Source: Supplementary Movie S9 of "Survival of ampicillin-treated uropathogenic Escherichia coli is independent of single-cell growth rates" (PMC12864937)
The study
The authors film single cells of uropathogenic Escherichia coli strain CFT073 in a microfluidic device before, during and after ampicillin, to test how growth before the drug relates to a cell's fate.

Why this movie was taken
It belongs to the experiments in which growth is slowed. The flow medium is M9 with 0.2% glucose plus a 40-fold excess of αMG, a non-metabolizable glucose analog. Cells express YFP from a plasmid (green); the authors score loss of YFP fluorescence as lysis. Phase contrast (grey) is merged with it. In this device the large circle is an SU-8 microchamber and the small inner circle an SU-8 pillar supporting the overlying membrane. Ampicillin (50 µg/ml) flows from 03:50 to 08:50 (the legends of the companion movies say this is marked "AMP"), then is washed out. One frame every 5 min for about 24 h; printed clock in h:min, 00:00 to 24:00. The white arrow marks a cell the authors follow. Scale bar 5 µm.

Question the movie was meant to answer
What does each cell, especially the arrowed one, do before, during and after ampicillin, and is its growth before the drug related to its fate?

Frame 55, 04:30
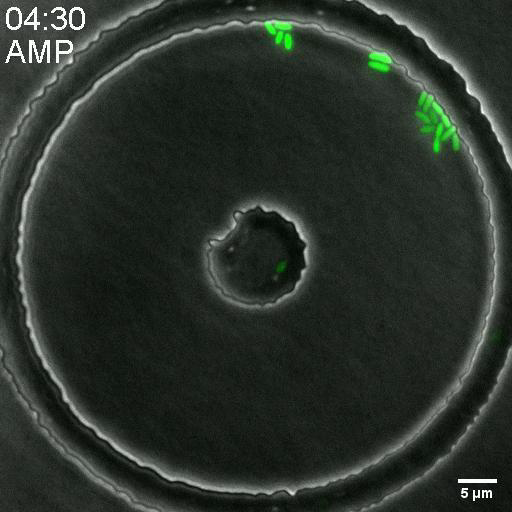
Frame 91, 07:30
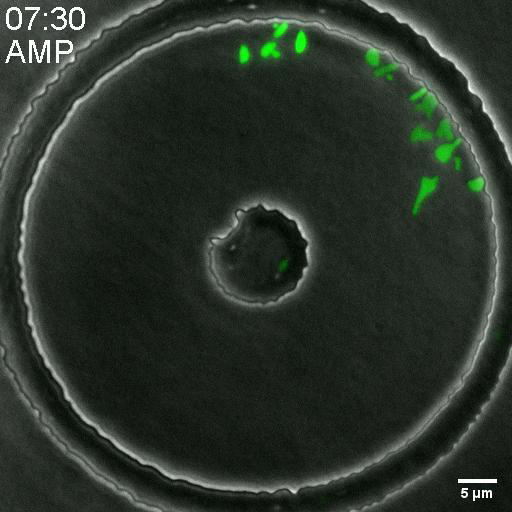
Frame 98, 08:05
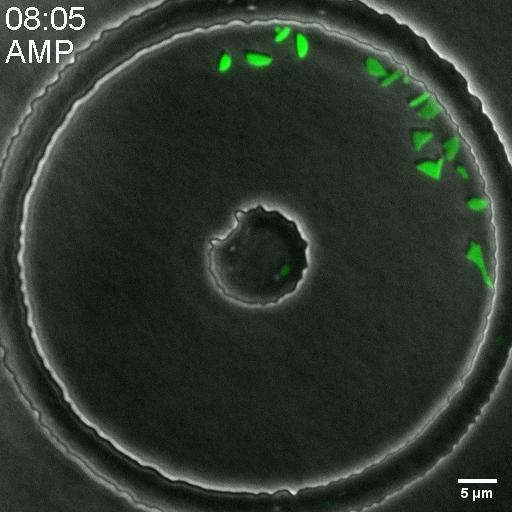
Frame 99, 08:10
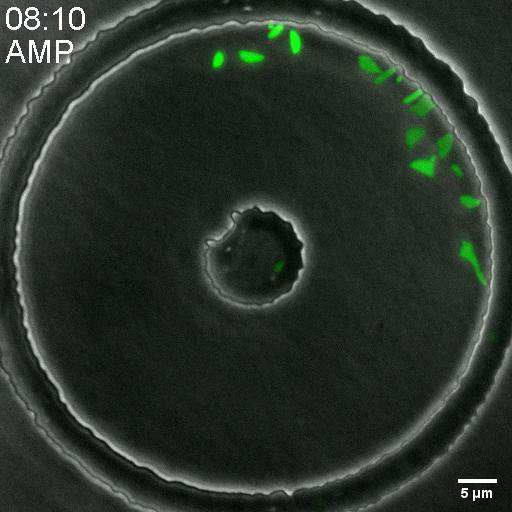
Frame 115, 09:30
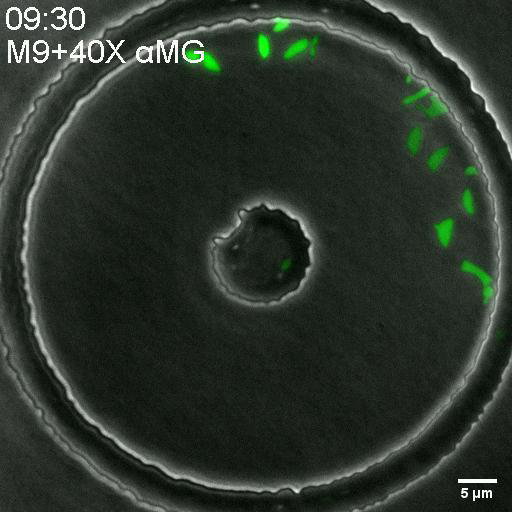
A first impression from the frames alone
A cell that did not grow before ampicillin starts elongating as a smooth rod while the drug is still flowing. Frames: the arrowed rod shows no clear lengthening from 00:00 to 03:45. It then goes from about 2.0 µm at 06:45 to about 3.0 µm at 08:50 under drug, with straight sides, while every other traceable grower is bulged or angular. Drug washout therefore does not trigger its wake-up. Established: growth at 50 µg/ml ampicillin should turn a cell into a target, and sugar or phosphosugar stress can alter ppGpp. In other work, high ppGpp with an L,D-transpeptidase allows cross-linking that escapes ampicillin. Inference: the cell may be tolerant while growing, through bypass cross-linking, efflux or permeability, altered targets, or locally lower drug, rather than being protected only by dormancy. A tilt change could explain a small part of the lengthening.

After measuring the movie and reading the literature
One resting bacterium starts growing during ampicillin
One arrowed bacterium did not grow for almost four hours, then began to lengthen as a straight rod about two hours into a five-hour ampicillin treatment and later divided; the source paper's supplement already counts such wake-ups under drug among its resting survivors.

Limits first. This is one cell. The pattern is absent in both other movies where a resting survivor could be judged, and the tests that would explain its survival (drug level at the cell, longer exposure, wall labelling, MIC of descendants) cannot be run on these movies.

What is seen: the arrowed rod holds 1.75 ± 0.05 µm from 00:00 to 03:45, with a growth rate not different from zero. Its first two hours in ampicillin are near zero or barely above. From about 05:50-06:20 it lengthens steadily, reaching 2.0 µm at 06:45 and 3.0-3.15 µm at 08:50, when the drug is removed. Doubling times in successive hours are about 382, 246 and 190 min in drug and 135 min after washout. It is thus faster after washout, through continuing acceleration or release from the drug; the data cannot tell which. It widens slightly but stays straight, constricts near 09:50, and its halves begin the new growth at that spot.

Artefacts do not account for it. The rod and its touching neighbour can be told apart in consecutive frames. The in-plane turn is mostly over by 06:30, before most of the lengthening. Its total signal rises, though by how much depends on the background chosen. Ampicillin reached the spot, since the neighbour in contact lost its shape; the level at the rod is unknown.

Elsewhere, the S8 cell, measured, is flat through the drug and lengthens only 40-60 min after washout. The S3 cell, by eye, does not grow in drug. Neither used αMG. Three further movies gave no trackable case.

The source paper already reports the class. Its Fig S8 legend says about 69% of non-growing survivors initiate growth during ampicillin and 31% during washout, and about 89% of the resting cells that lyse in M9 also start in drug. I read that legend but could not see the plot. Some survivors regrow without marked shape change. The movie legend, saying only that growth resumes after washout, is loose for this cell. The nearest other paper opened describes slow-growing, elongating cells surviving beta-lactams while waking from starvation (PMC13336005).

That washout did not trigger growth is supported for this cell. Bypass cross-linking, efflux and altered targets are untested; the paper found no link between survival and ptolC reporter level. The simplest inference, about even odds, is a late waker with less than one doubling behind it at washout. What is left as new is its time course and kept rod shape, in one cell.

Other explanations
1. Real tolerance during growth (L,D-transpeptidase cross-linking with high ppGpp, altered targets): untested, no direct evidence. The known bypass needs YcbB production plus raised ppGpp (PMC5089857 abstract). About 8%.
2. Efflux or permeability: the paper found no single-cell link of ptolC-mCherry with survival; not measured in this cell. About 8%.
3. Locally lower or decaying ampicillin: the touching neighbour lost its shape, so drug reached the place; the level at this rod, and later in the exposure, was not measured. About 17%.
4. Filamentation-type partial effect of ampicillin (division blocked first, lengthening continues): slow lengthening without division in drug, slight widening, division about 1 h after washout all fit; overlaps with the best explanation. About 14%.
5. Tilt, focus or identity swap: against it, the continuous track, angle trace, and rising signal under both background choices. About 3%.

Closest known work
Nearest: PMC12864937 (source; opened): counts the same class in Fig S8.
Nearest other paper opened: PMC13336005 (passages): cells resuscitating from starvation, 'transiently tolerant' ones keep growing at reduced rate and elongate under beta-lactam, then divide rapidly after removal. Same: waking, slow, elongating survivors. Different: starvation history, trenches, many cells; here one resting cell in an αMG-slowed culture.
PMC12074638 (passages): E. coli under ampicillin; a non-growing persister silent before and during drug that regrew after removal. Differs in timing of waking.
Abstract only: PMC5089857 (YcbB plus ppGpp bypass), PMC10625690 (basal ppGpp and ampicillin), PMC10090945 (resuscitation after ampicillin).
Left as new: only this one cell's time course and its kept rod shape.

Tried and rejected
Identity swap: consecutive frames 44-119, none seen. Tilt: angle, width and signal checked, not the main cause; the size of the signal rise depends on the background chosen. Green-minus-red images were blocky from chroma compression and were dropped. First tracking script returned nothing and was rewritten. Frames 41-44 and 98, with brightness or focus jumps, were left out of fits. Washout as trigger: rejected for this cell, fits the S8 cell. S8 frames 24-26 were out of focus and not used. The S11 arrowed cell could not be resolved.

